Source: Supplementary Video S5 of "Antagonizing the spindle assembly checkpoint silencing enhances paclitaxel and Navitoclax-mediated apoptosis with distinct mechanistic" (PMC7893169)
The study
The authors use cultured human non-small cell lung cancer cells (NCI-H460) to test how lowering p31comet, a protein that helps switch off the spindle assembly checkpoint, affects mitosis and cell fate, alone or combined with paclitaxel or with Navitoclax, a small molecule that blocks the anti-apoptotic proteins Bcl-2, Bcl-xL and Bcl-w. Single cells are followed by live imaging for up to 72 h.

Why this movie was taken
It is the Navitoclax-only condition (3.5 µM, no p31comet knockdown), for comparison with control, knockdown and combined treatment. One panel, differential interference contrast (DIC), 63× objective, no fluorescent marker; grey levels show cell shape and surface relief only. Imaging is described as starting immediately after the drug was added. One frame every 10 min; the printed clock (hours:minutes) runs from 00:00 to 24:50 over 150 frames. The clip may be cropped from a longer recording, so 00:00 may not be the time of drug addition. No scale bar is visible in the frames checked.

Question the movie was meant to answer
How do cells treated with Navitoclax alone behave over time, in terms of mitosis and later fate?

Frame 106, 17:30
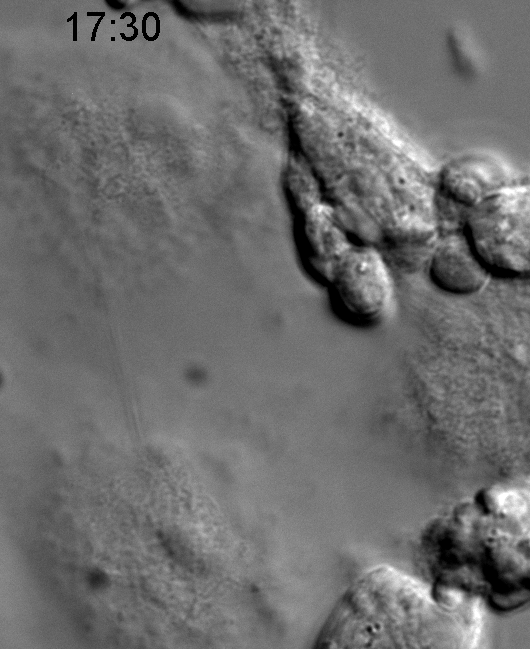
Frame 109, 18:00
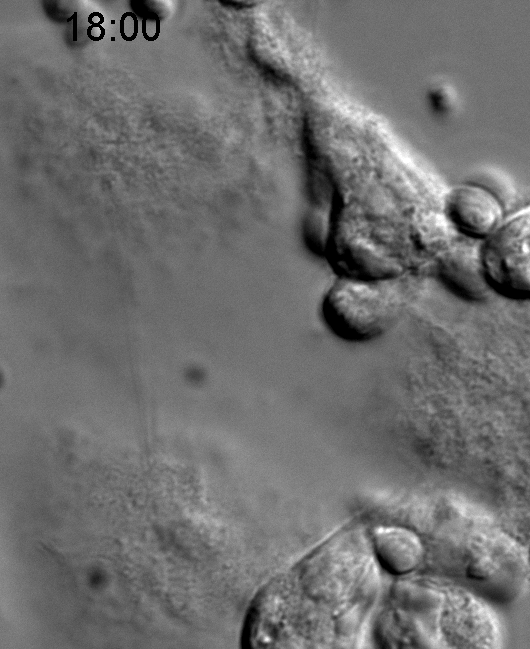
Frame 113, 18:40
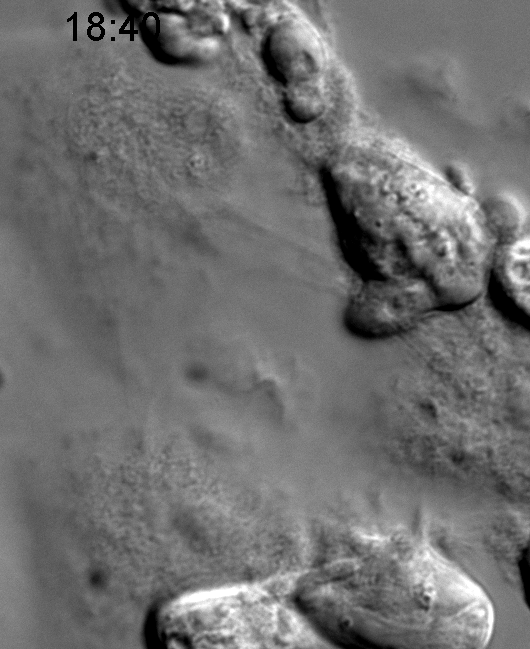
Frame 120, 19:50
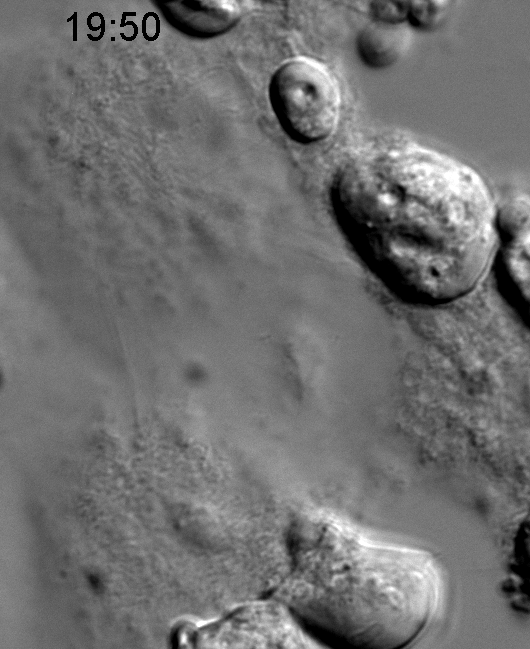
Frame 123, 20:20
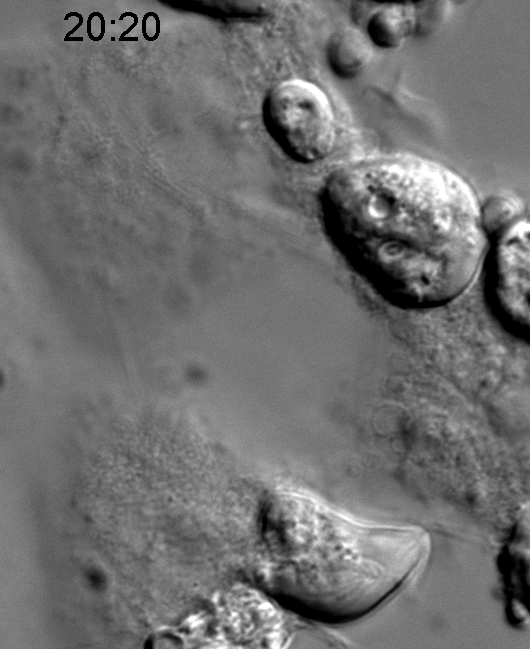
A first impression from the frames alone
Collapsed cells tend to go from a bleb storm to a smooth body with one organelle-free cap or front. Seen: the upper cell blebs at 16:10, smooths by 19:00 and has a sharply bounded clear cap from about 23:10. The lower right body blebs from 16:40, is a smooth lens by 18:40 to 19:00, and has a broad clear front at 19:50 to 20:20. The upper left daughter blebs at 23:30 to 24:10 and is a smooth body with a broad clear margin by 24:30 to 24:50. Known: apoptotic blebbing usually proceeds to fragmentation, whereas confined or poorly adherent cells can move to a bleb-based amoeboid state with a large stable organelle-free bleb. Inference: these cells may share a rounded-cell programme of high contractility, then polarisation, that is separate from execution of death. The notes treat each reversal singly; the recurrence is the new point.

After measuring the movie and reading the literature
Blebbing collapsed cells smooth over; caps vary
In this movie two clearly followed lung cancer cells that balled up and bubbled became smooth again, but only one of them then grew a distinct clear cap, four hours later, and the movie cannot tell recovery from a late stage of dying.

The tests that would settle this (caspase, membrane leakage, actin, inhibitors) cannot be run on a DIC movie, and those that could be run mostly went against a shared ordered programme.

Late in this Navitoclax movie, flat cells draw up and bubble. The first reader saw several become smooth with one clear, granule-free zone and proposed contraction followed by polarisation.

Smoothing is real in two securely followed cells of five uncensored collapsed bodies. The upper cell blebs from 16:10, keeps large blebs to about 18:20 and is smooth by 19:00. The upper-left daughter blebs from 23:30 to about 24:20 and is smooth at 24:30. The upper cell's cap is also real: a low-texture stretch of about 24-32 px appears at 23:20 and is present in every sampled frame afterwards.

The full sequence with a distinct cap is secure in one of five. Its cap comes four hours after smoothing. The daughter's fainter margin is measurable only in the last two frames and absent in the two before. The lens at lower right has a long-lived clear front, but three or more bodies overlap before it appears, one already smooth, so its blebbing past is unproved. It also has two clear lobes. A round body and a granular body show no lasting cap. Lens and upper cell do not travel steadily towards their clear side. Ordinary storm blebs are just as clear as the cap.

One siRNA-only cell in S3 also goes from blebbing to smooth-edged, without a secure cap. So smoothing can occur without Navitoclax. Four other movies are not testable.

Committed reading: some cells stall in or pass beyond an apoptosis-like bleb storm and form clear lobes at variable times (0.45). Late degeneration with blister formation is close behind (0.40), helped by vacuoles in the upper cell. A stereotyped programme is 0.10. Cause and survival are untested, and no cell is seen to respread.

The paper prints the same daughter blebbed and then smooth in Fig 5g but states only its death 23 h after division. The nearest opened work, on anastasis, already reports reversal of blebbing and fusion of fragments, after drug removal; stable single blebs are known in migrating cells. What remains is modest: bleb onset may not be the moment of death, and one cell formed a cap long after blebbing ended.

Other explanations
1. Late apoptosis or secondary necrosis: bleb contraction fails, then a clear blister swells. About 0.40. For: large vacuoles in the upper cell from about 19:40; cap enlarges within 10-20 min, four hours after smoothing; 96.67% of Navitoclax cells scored as post-mitotic death. Annexin/TUNEL data in the paper are for siRNA and paclitaxel only. Against: contrast kept to 24:50, shape-changing lens, no lysis seen. Shape change alone does not prove life. Untested.
2. Shared contractile programme, then polarisation (first reader). About 0.10. For: one sharp cap in the upper cell, lost adhesion. Against: lags of about 4 h and about 10-20 min, two lens lobes, two capless bodies, no travel towards the cap; full secure sequence in 1 of 5.
3. Lens front as thin lamella-like spreading rather than a bleb, about 0.05 as sole account; plausible for that one body (corners, ridges, tethers). Untested without actin.
4. Drift, focus or saturation artefact: rejected for the upper cap (clear and granular areas compared in the same frames). Identity mixing is not rejected for the lens.

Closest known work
NEAREST OPENED: PMC6170572 (anastasis review). HeLa cells recover shape after blebbing, shrinkage and caspase-3 activation, and apoptotic bodies fuse back. Same: blebbing reverses, a body merges. Differs: stimulus washed out, reporters, full recovery; no clear cap in the passages read. Left as new here: smoothing with the drug apparently still present (2 cells) and a late clear cap in one of them, meaning unknown.
PMC9337749 (opened, a check, bleb review): stable or leader bleb after raised contractility or confinement. Same: one large clear bleb. Differs: living migrating cells, not after apoptosis-like collapse; no such migration here.
PMC6414319 (opened, a check, hESC): dynamic and apoptotic blebs separated by retraction rate and dyes; bleb formation takes 7-8 s, so 10-min frames cannot classify blebs.
PMC7893169 (opened): source paper.
Abstract only: PMC4328143 (contractility-triggered stable-bleb cells), PMC4522647 and PMC8253594 (leader blebs), PMC8087448 (ROCK1 cleavage and apoptotic blebbing).

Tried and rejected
Drift, saturation and focus as the source of the upper cap: rejected. Whole-frame registration was unstable vertically and replaced by a fixed debris spot, itself an outlier at frame 149. Texture test of the early lower-right rim: failed to separate it from cytoplasm. Texture test of the daughter margin at 147-148: negative. S1, S2, S4 and S6 as controls: too short or no death. Migration towards the cap: not supported. Late-blister and BH3-mimetic survival searches found nothing close. Boxes and apex points were placed by hand, without repeat scoring.

